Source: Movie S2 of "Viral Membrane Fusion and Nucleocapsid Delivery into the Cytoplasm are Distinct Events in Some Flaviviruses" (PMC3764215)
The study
The authors follow how virus particles of two flaviviruses, Japanese encephalitis virus-like particles (JE-VLPs, noninfectious) and yellow fever virus, enter cultured cells. They use live imaging, fusion assays and infectivity assays, with drugs that disturb different parts of the endocytic pathway.

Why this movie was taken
It is the nocodazole condition of the live tracking experiments. Nocodazole depolymerises microtubules; cells were pretreated with 20 µM for 1 h. Live Vero cells (monkey kidney) were given JE-VLPs, which stayed in the medium during filming. Red is rhodamine C18 (R18), a lipid dye loaded into the particle envelope at a self-quenching concentration, so it becomes brighter when diluted into another membrane. Blue is Hoechst (nuclei). Single-panel confocal time-lapse, 4 µm slice, 37°C, one frame every 10 s (98 frames, so about 16 min if every frame is one capture). Playback is 7 frames per second. No clock or scale bar is visible; the time of the first frame relative to particle addition is not stated.

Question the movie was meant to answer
In nocodazole-treated cells, does the red R18 signal change over time, and if so when, where and in what way?

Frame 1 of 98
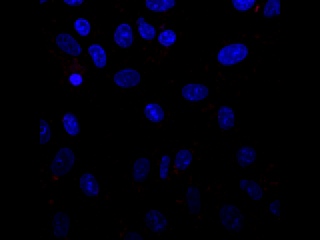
These are Vero cells, seen by their Hoechst-stained nuclei, with JE-VLPs in the medium. The particles carry the viral envelope proteins but no infectious genome. In flaviviruses generally, particles bind the cell surface and are taken up, often through clathrin-coated pits, into endosomes. Proton pumps acidify these, and low pH rearranges the E protein so that it merges the viral and endosomal membranes. Dynein normally hauls endosomes along microtubules toward the cell centre as they mature. Nocodazole removes those tracks, so the test is whether fusion still occurs without long-range transport, and where. Fusion should dilute R18 into the endosomal membrane and relieve its quenching, although R18 can also transfer between membranes without fusion.

At this point there is little sign of dequenching: R18 is very dim across the cells, in sparse specks, with a few stronger clusters beside nuclei. Most of the dye is probably still quenched in intact particles, bound or recently internalised; the slice cannot separate those locations. The clusters may be particle aggregates, earlier uptake or some early fusion. Most nuclei are oval and intact, so the layer looks largely healthy, but one small, round, intensely stained nucleus suggests condensed chromatin, from a dying or perhaps mitotic cell.

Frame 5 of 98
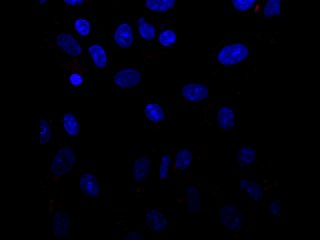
The particles show no clear rise in fusion over these roughly 40 s. R18 stays dim in all the cells, and the faint specks come and go from one capture to the next without any building into a lasting brighter spot. Most of the dye therefore probably remains quenched in unfused envelopes, as expected if particles are still binding, being taken up or waiting for their endosomes to acidify.

The stronger R18 clusters beside several nuclei stay roughly in place and do not visibly gather toward the cell centre. That would fit endosomes without microtubule tracks, but surface-bound aggregates would also sit still, and the interval is too short to decide.

The weak haze beside the small condensed nucleus also persists. It appears faintly in the Hoechst channel as well, so it may be autofluorescence or dye taken up by a dying cell rather than viral fusion. That nucleus keeps its compact shape, with no sign of division.

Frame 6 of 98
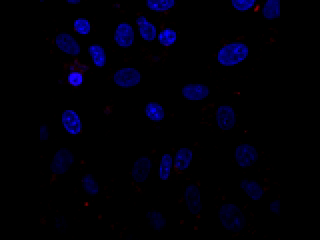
The particles still give no convincing sign of fusion. A few compact R18 spots are new, some of them well away from any nucleus, but the nuclei change in the same 10 s step. Several in the lower part of the layer fade and shrink, while others show sharper chromatin. Nuclei do not remodel together that fast, so the focal slice has probably shifted, bringing different particles into view. A spot that then stays and brightens at a steady focus would be better evidence of dequenching; one that vanishes could be a particle drifting in the medium.

The older R18 clusters beside nuclei remain near their places, so there is still no inward gathering.

Beside the condensed nucleus, the haze now resolves into small patches carrying both Hoechst and R18 signal. This strengthens the case for a dying cell, perhaps with DNA-containing fragments or autofluorescent debris, so its brightening should not be counted as viral fusion.

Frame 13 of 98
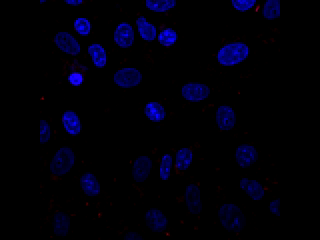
The particles still show no sustained rise in fusion over these roughly 70 s: R18 stays dim overall, so most dye is probably still quenched in unfused envelopes.

A few particles or small aggregates do hold their places. Two R18 spots among the lower cells stay put for most of the interval, but the one already bright weakens to about half, whereas dequenching should brighten it. Others, near the left and bottom edges, appear and last several captures. These are probably held on cells or in endosomes, unlike one bright spot seen in a single capture, which fits a particle drifting past. None moves steadily toward a nucleus, though without microtubules that says little about fusion.

The lower nuclei gradually regain about the Hoechst brightness they had before the sudden change at frame 6, while R18 in the debris beside the condensed nucleus falls. The slice therefore seems to be settling back through the lower cells, so modest R18 changes here, including that weakening, cannot yet be read as fusion or its loss.

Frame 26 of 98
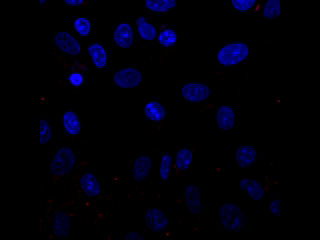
R18 is just beginning to rise in the lower-left cells. For most of these roughly 130 s their signal stays level, but over the last two captures, about 4 min into filming, a very faint mottling appears in the cytoplasm around and below the nuclei. Early dequenching could look like this, although it is so weak that it needs to persist before it means much.

Two small R18 specks away from the nearest nuclei also become more distinct, hold their places across successive captures and are still there now. The nuclei keep nearly the same outlines and Hoechst brightness, so the slice is steadier than before and a focus shift explains this less easily. Slow dequenching in near-stationary endosomes would fit, but particles settling into the slice or clustering could look the same.

Elsewhere some specks weaken and the cluster between two lower nuclei only flickers, so R18 over the whole layer has not clearly climbed; most dye probably remains quenched. The long-lasting spots do not approach nuclei, as expected without microtubule tracks, though surface-bound particles would behave the same way. A new bright spot near the right edge is first seen in this capture and probably marks a particle that has just arrived.

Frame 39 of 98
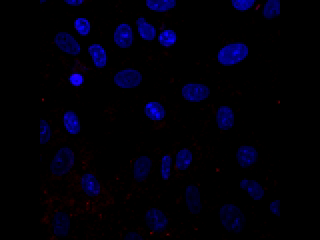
R18 is now dequenching in the cytoplasm of a few cells, in the first clear and sustained rise of this movie. Around the lower-left nuclei the faint mottling that began at about frame 25 strengthens in nearly every capture and is obvious by frame 39, between about 4 and 6 min into filming. Nuclear outlines and Hoechst brightness stay steady, so focal drift is a weaker explanation than before. Much fainter patches also emerge beside the central nucleus and a few others.

The signal rises as a field of weak patches rather than as brightening of the existing spots: one fades, and another holds without clear gain. Probably many particles are fusing in scattered endosomes, with dye spreading into cell membranes, and it happens without visible inward movement. R18 transferring to membranes without fusion could give a similar haze.

The spot near the right edge stays in place throughout, so it is probably an attached particle or aggregate.

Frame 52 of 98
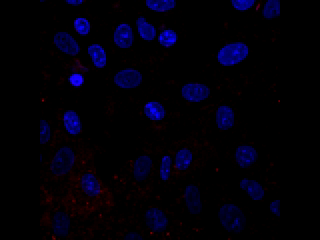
R18 dequenching continues at a steady pace in the lower-left cells over these roughly 130 s. The mottled signal around the nucleus there thickens into a more continuous haze that fills the cytoplasm but largely spares the nucleus, and about a dozen brighter puncta now stand out within it. It stops abruptly at the dark area beside it, probably the cell's border, so the freed dye seems to stay within the membranes of that cell or its immediate neighbours. Scattered fusion, with lipid then spreading through endosomal and connected membranes, would produce both haze and puncta. A much weaker haze also emerges around the paired nuclei further right, while most other cells stay dim; uptake or fusion timing probably differs between cells.

One faint speck lying between two lower cells brightens by about frame 45 and stays brighter despite flicker, nearly in place. Local fusion or particle clustering could explain it. Nothing converges on the nuclei, so the dequenching proceeds without visible long-range transport, though non-fusion dye transfer remains possible. R18 also rises in the dying cell's debris, showing that brightening alone does not prove fusion.

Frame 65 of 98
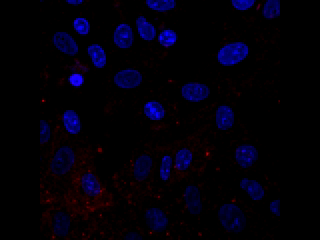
R18 dequenching continues without slowing in the lower-left cells, and a second group of cells is now clearly joining in. The lower-left signal grows by about half over these roughly 130 s, at the same pace as before, in both the haze and the puncta within it. Around the paired nuclei and in the cell across the dark gap the weaker haze becomes easier to see, and it too ends sharply at the gap. Continued fusion in scattered endosomes, with lipid spreading between connected membranes, would fit, as would some non-fusion transfer.

Two bright R18 spots behave differently. Between about frames 61 and 63 they appear abruptly, one at the edge of the dark gap and one beside the paired nuclei, and both remain at frame 65. Neither grows from a dim precursor, and one capture before the gap-edge spot settles, a similar spot lies about half a nuclear length away, over the gap. Particles or aggregates landing from the medium are therefore likelier than sudden fusion. Several older specks fade meanwhile, perhaps through dye spreading or slight movement out of the slice. R18 still does not gather around nuclei, so dequenching here does not visibly need long-range inward transport.

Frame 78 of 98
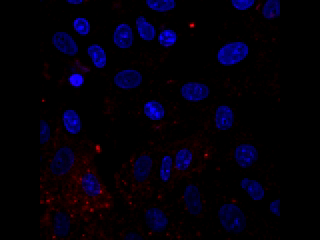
R18 dequenching speeds up somewhat in the lower-left cells, and its puncta multiply. From about frame 67, more of them stand out around the nucleus and through the cytoplasm below it, and they brighten gradually, mostly in place, while the haze between them rises too. The nuclei keep their outlines and Hoechst brightens much less, making a focus shift less likely. Individual endosomes probably hold increasing amounts of freed dye, through repeated fusion or by merging with neighbours, though non-fusion transfer into endosomes could look similar. Puncta also sharpen in the cell across the dark gap, and the haze around the paired nuclei grows by roughly 40%, so these cells are following the same course later or from fewer particles.

Two brighter events are abrupt. A new spot appears between two upper nuclei at frame 71, shifts slightly and then stays. The spot at the gap's edge doubles in brightness and elongates between frames 73 and 74, just after a separate speck was seen over the gap close by. Landing or joining aggregates probably explain both better than fusion, since no haze spreads around either. The puncta show no sustained inward movement, so the brightening still does not visibly depend on long-range transport.

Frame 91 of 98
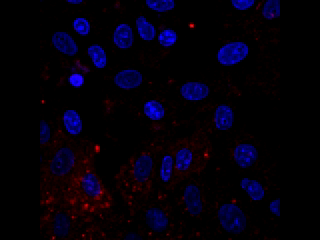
Freed R18 keeps accumulating in both puncta and the membranes between them. Below the lower-left nucleus, puncta become brighter and coarser over these roughly 130 s, within flicker between neighbouring captures, and the haze around them rises in about the same proportion. Dye is therefore not visibly being withdrawn from the haze into compartments. The cell across the gap gains about 40%, with more distinct puncta, and the haze around the paired nuclei about 30%. Continued fusion into many endosomes, with some lipid leaking on into other membranes, would do this; so would non-fusion dye transfer.

The puncta brighten nearly in place and stay scattered through the cytoplasm. Those touching the lower-left nucleus were already there and have been brightening gradually, so they are not new arrivals. This would fit endosomes stranded without microtubule tracks yet still permitting dequenching.

The large spots at the gap's edge and between the upper nuclei persist without releasing haze, which fits attached, unfused aggregates. Most upper cells remain dim, although a very faint haze is now visible among the upper-right nuclei, so uptake or fusion still differs strongly between cells.

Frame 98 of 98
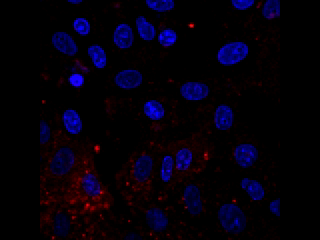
R18 dequenching has not finished when filming stops. In the lower-left cells, signal keeps climbing over these last 70 s at about its earlier pace, in the coarse puncta below the nucleus and in the haze between them, while Hoechst barely changes. Only the cell across the gap seems to slow. There, one punctum between the nucleus and the gap brightens by roughly half within about three captures, by frame 94, and stays bright, almost in place. Fusion in a stationary endosome, or two compartments merging, would fit. The large spot beside the paired nuclei becomes larger from about frame 92, probably because another particle joins it; the other large spots still release no haze.

Over about 16 min, then, R18 rises gradually and almost steadily from roughly 4 min, strongly in only a minority of cells, as haze with growing puncta and without visible convergence on nuclei. Probably JE-VLPs can fuse in endosomes without long-range microtubule transport. Short movements between captures remain possible, and this movie alone cannot exclude non-fusion dye transfer, confirm microtubule loss, or show whether the rate is normal.

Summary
JE-VLPs carry self-quenched R18. In flaviviruses generally, acidified endosomes trigger E-driven fusion, which would dilute the dye into the endosomal membrane and brighten it. Nocodazole should remove the tracks that carry endosomes inward. For about 4 min R18 stayed dim, with scattered specks and a few clusters, so most envelopes were probably unfused. From about frame 25 (4 min), mottled signal built up in the lower-left cells and was clear by frame 39 (6 min). It thickened into cytoplasmic haze that largely spared the nuclei, with puncta standing out in it by frame 52 (8.5 min), and by frame 65 (11 min) the cells around the paired nuclei had clearly joined. Haze and puncta then rose together, nearly in place and somewhat faster around frames 65 to 78, and were still rising in the lower-left cells at frame 98 (16 min). Nothing visibly converged on nuclei, and many upper cells stayed dim. Probably particles fused in scattered endosomes without long-range transport, though R18 can also transfer without fusion.

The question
Yes, R18 increases in nocodazole-treated cells, gradually and strongly in only some of them. Frames 1 and 13 show sparse, dim signal; frame 39 shows the first clear rise; frames 78 and 98 show haze plus many bright puncta in the lower-left cells and weaker ones across the gap. No plateau is reached, except perhaps in the cell across the gap. The movie answers when, where and how the signal changes, relative to the start of filming. It answers the underlying question only partly. In the companion untreated movie R18 also rises slowly as haze and puncta in a few cells, and there too most puncta hardly move between these 10 s captures, so the lack of inward movement here cannot be credited to nocodazole. Particle dose and display brightness may differ, so rates cannot be compared. This movie alone cannot prove fusion or confirm depolymerisation.

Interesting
First, neighbouring lower-left cells brighten early and strongly while most upper cells stay dim. The difference is clear, and untreated cells are uneven too, so nocodazole need not cause it; receptor level, endocytic activity or local particle dose are guesses. Counting bound and internalised particles per cell, then imaging a pH sensor, would separate these.

Second, haze and puncta grow in proportion, and the rise is slow. Tracked dengue particles brighten about fivefold in single fusion events, the first about 5 min and nearly all within 17 min after infection, mostly in late endosomes (PMC2592694). The timing here is compatible, but the gradual haze probably sums many events or dye moving on, since R18 can reach the endoplasmic reticulum by non-vesicular transfer (PMC12967523). In the companion wortmannin movie spots multiply with almost no haze, which argues against haze arising simply wherever particles are present, unless the dose was too low. Rab5 and Rab7 markers with faster imaging, and bafilomycin or fusion-defective particles, would test this.

Third, large bright spots appear abruptly, at the gap's edge, beside the paired nuclei and between two upper nuclei, and persist to the end. The first and last spread no lasting haze. They are probably attached aggregates that have not fused, with moderate confidence; the gap-edge spot settled after a spot was seen nearby, and later doubled in brightness within one capture. Envelope-antibody staining before permeabilisation would show whether they remain outside, and filtering the particles should reduce them.

